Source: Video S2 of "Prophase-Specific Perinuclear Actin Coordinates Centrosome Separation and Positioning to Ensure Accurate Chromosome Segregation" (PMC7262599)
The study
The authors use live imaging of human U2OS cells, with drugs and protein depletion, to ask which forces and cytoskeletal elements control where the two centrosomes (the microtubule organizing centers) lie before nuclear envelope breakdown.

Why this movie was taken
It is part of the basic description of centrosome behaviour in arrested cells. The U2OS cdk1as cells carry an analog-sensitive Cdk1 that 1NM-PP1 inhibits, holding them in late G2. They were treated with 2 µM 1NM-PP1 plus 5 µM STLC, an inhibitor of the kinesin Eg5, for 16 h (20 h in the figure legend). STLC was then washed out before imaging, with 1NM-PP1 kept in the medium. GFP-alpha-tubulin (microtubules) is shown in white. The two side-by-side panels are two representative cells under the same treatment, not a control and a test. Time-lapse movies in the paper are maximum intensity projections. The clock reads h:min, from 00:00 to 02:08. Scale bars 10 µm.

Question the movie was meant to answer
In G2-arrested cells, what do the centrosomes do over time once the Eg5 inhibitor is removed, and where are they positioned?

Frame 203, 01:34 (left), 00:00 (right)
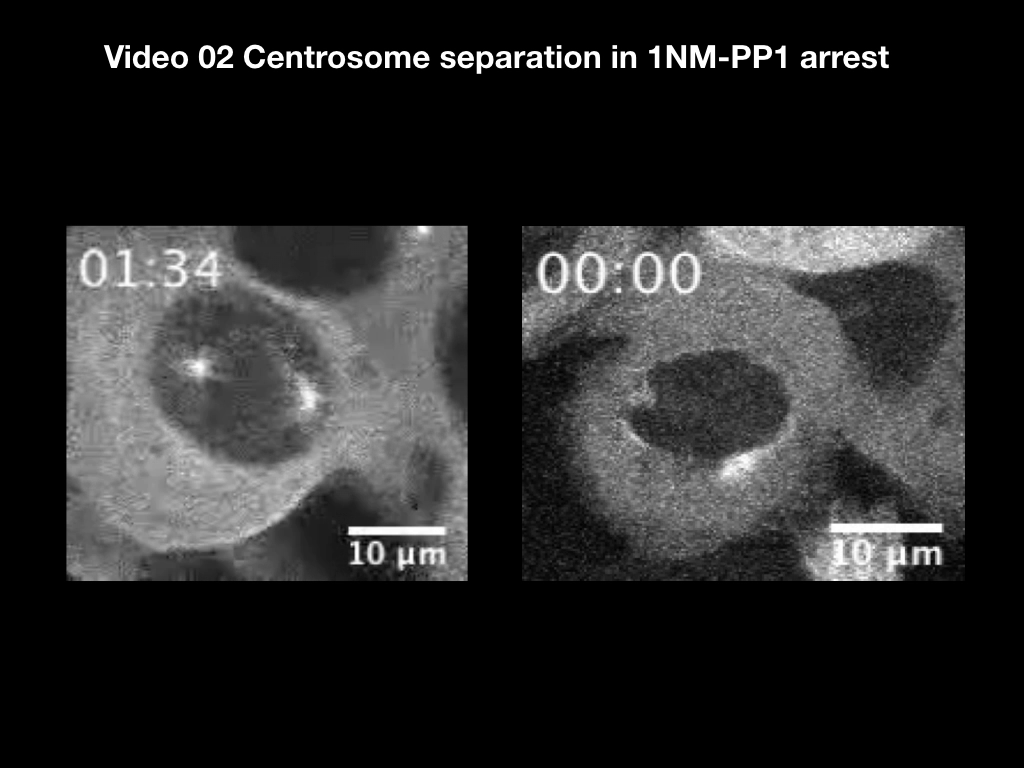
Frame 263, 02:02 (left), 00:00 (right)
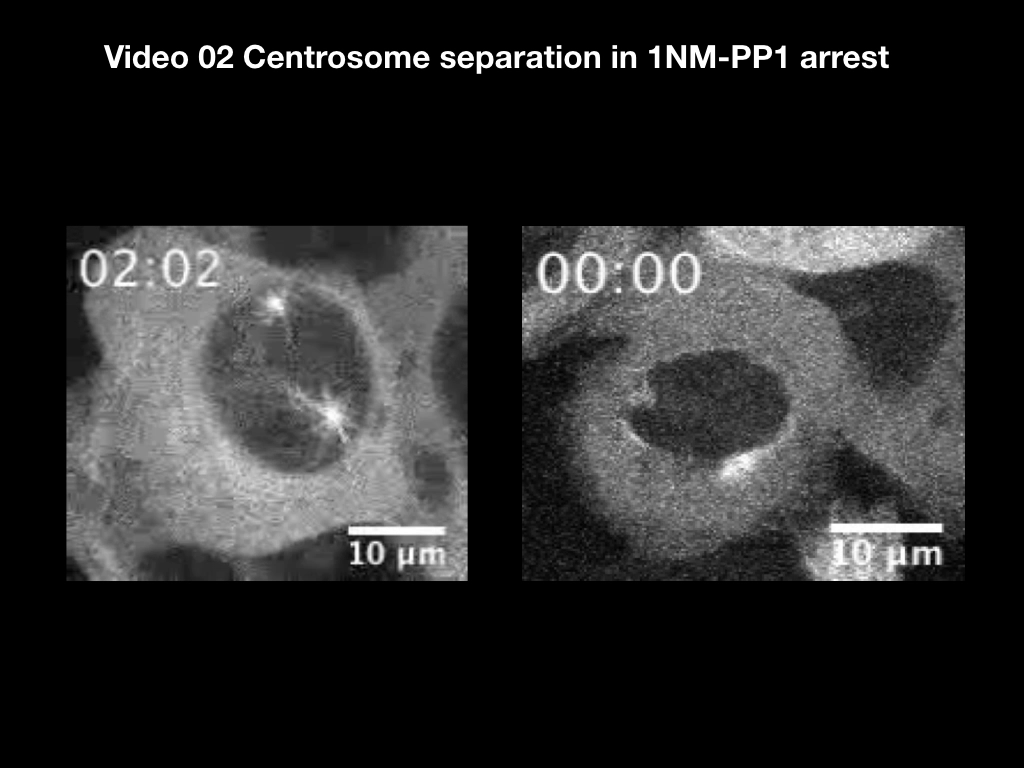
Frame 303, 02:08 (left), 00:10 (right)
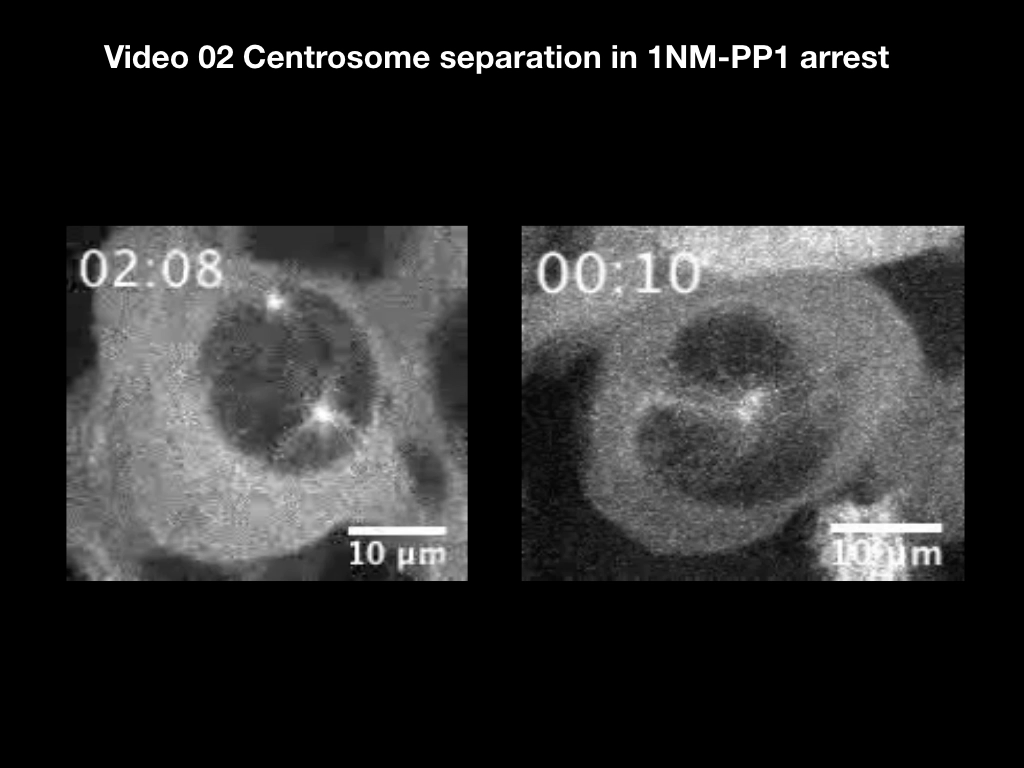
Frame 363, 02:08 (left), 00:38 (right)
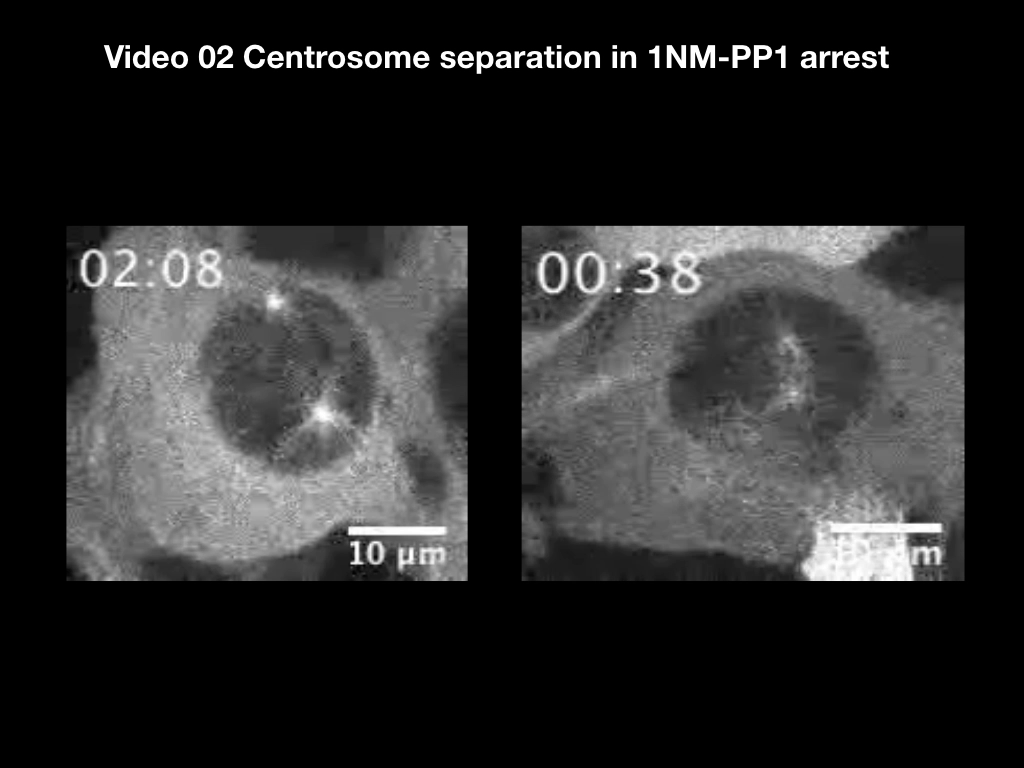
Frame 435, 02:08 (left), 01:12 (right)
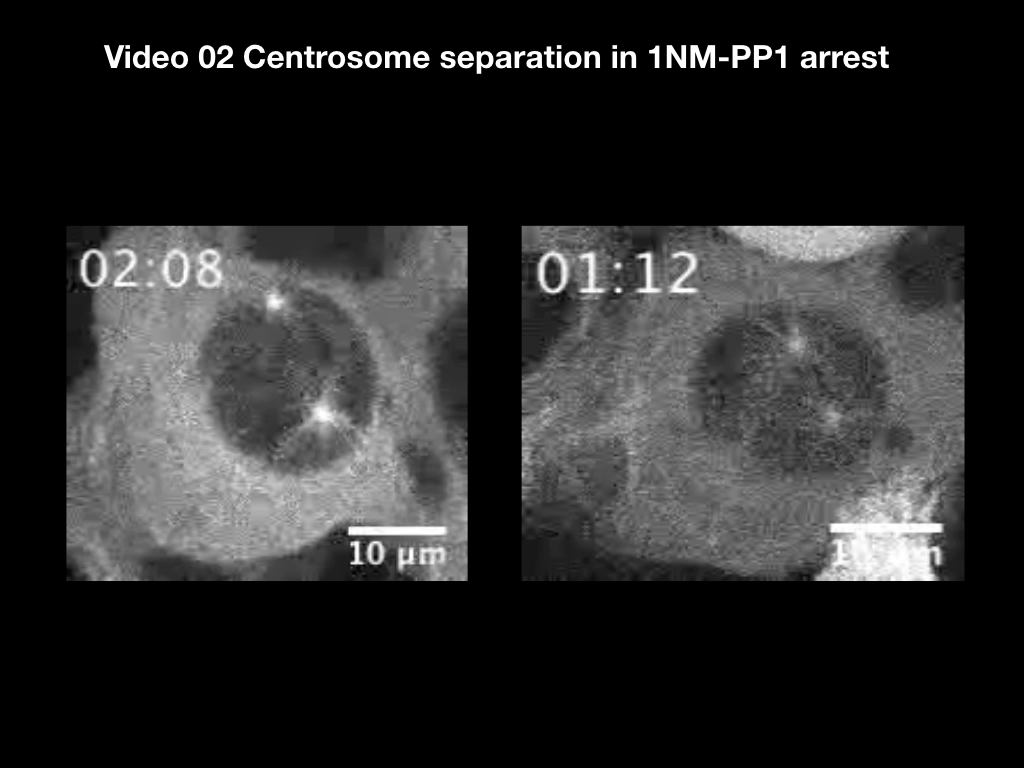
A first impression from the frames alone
In both cells one centrosome roams over the nucleus while its sister, with the larger late aster, stays nearly put. Seen: in the left cell, after allowing roughly for nuclear translation, the centrosome that ends at the rim moves about 7 µm over the nucleus between 01:34 and 02:02. The sister that develops the large aster moves only about 2–3 µm. In the right cell, the renewed separation after the pause is mostly displacement of the weaker centrosome toward and along the rim, while the brighter one barely shifts. These are rough projected estimates and nuclear rotation is not removed. Established: mother and daughter centrioles differ in mobility and microtubule anchoring in G1 cells. Inference: a stronger aster may be better anchored to the envelope or actin, so that late separation is one-sided rather than a symmetric push.

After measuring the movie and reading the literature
One centrosome moves while its sister stays put
In both arrested human cells shown, one of the two microtubule-organizing centers travels farther over the nucleus than its sister late in the movie, a lopsidedness the authors already measured in 52 such cells, and the suggested link to a bigger microtubule star fits only one of five cells measured.

The test that mattered most went against the interpretation. If a larger aster anchors its centrosome, the larger-aster sister should be the one that moves less. By aster area or disc signal that is so in 1 of 5 cells measured: the left cell here, not the right cell, not two cells of Video S3, not one cell of Video S1. By core brightness it is so in 2 of 5, both cells here.

Before mitosis the two centrosomes are pushed apart over the nucleus by Eg5. The first reader saw that, late in this movie of G2-arrested cells released from Eg5 inhibition, one centrosome does most of the moving. That is present in 2 of 2 cells. Relative to the nuclear centroid the left cell's rim-bound centrosome travels 7.9 µm between 01:34 and 02:02 and its sister 2.4; in the right cell between 01:24 and 01:46 it is 3.3 and 1.4. Removing the turning of the fitted nuclear outline leaves 8.3 v 2.9 and 3.5 v 1.4. Outline is a poor guide to true turning: about 50 degrees would be needed to equalize the left sisters, but only 15 to 20 the right ones, so the right case is fragile. In the left cell the pair distance barely grows, so this is one centrosome swinging round, not one-sided separation.

Over non-overlapping 20-min windows the same centrosome moves more in 7 of 7, in the nuclear frame; in 10-min windows, 9 of 14. This goes against pure momentary noise. Exceptions are left 01:00-01:34 (1.7 v 2.1 µm) and early lab-frame windows.

The left sister with the larger aster does stay put (12.7 v 7.9 µm2), and had the larger aster before the late run too. In the right cell asters are equal (7.2 v 7.5), and the smaller-aster sister moves more in only 2 of 8 windows. Within each cell, relatively larger aster goes with more movement, though windows are few and rim position confounds the measure. In Video S3 the brighter centrosome moves more in one cell and equally in the other (inward motion under STLC); in Video S1 the brighter one moves more (cycling cell, lab frame).

The source reports the asymmetry: text, Figure 1B with 52 cells beside stills of these two cells, and no relation to centrosome age in Figure S1. Passages and Figures 2 and 4 contain no aster-size test.

Seen: unequal movement. Untested: cause, anchoring, height, age in these cells. Real, already reported; aster anchoring not supported.

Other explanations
1. Larger aster anchors its centrosome. For: main left cell, the smaller-aster sister moves more in 5 of 6 ten-minute windows (centroid frame; 3 of 3 twenty-minute). Against: main right cell 2 of 8 (1-2 of 8 across frames; 2 of 4 twenty-minute); within each cell a relatively larger aster goes with relatively MORE movement (rank correlations +0.26 to +0.77 left, +0.64 to +0.86 right, only 6 and 8 windows); Video S3 0 of 2; Video S1 0 of 1. Rim position confounds aster area. About 0.06.
2. Nuclear rotation or height. For: -15 to -20 degrees would equalize the right cell; ellipse angle is noisy; height is lost in projection. Against: smoothed outline turns only -5 and +2 degrees; left needs about +50. As whole cause about 0.04 left, 0.2 right; about 0.1 overall.
3. Chance outcome of equal movers, windows chosen afterwards. Arithmetic for equal two-dimensional random walks: ratio of at least 3.3 either way 0.17, at least 2.4, 0.30. Against: left net 7.9 of 8.7 µm path is directed; same mover in 7 of 7 twenty-minute windows. About 0.15.
4. Mother/daughter age. Against: Figure S1C curves overlap. About 0.03.

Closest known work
Nearest, opened: PMC7262599 (source; passages, Figures 1, 2, 4, S1). Same: same cells, same asymmetry in 52 cells, age excluded. Left as new here: only a small negative check of aster size (1 of 5 cells) and a rough rotation check. PMC10791920 (passages): prophase centrosome positioning, LINC, RPE-1; no sister-mobility/aster link in the passages. PMC7290758 (passages): centrosome-Golgi dynamics, mother centrioles tracked in G2; none. PMC10140047 (passages): BICD2/dynein in G2 separation; none. Piel et al. 2000 known only through the source's citation; not opened.

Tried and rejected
My first draft said the mover role changes over time; a check shows it mostly does not in the nuclear frame, so that is withdrawn, as is the draft's guess of +20 to +40 degrees rotation in the left cell. Threshold nuclear segmentation failed. Left tracks in a check were misplaced and discarded; re-seeded in a check. Video S5 overlay reading failed (nuclear dot never found, circles unstable). Video S1 is lab frame only with no nuclear correction; its aster signal flips in 1 of 7 images read. Video S3 is in pixels, rotation not removed. Checks failed (a check gave only the left scale bar).

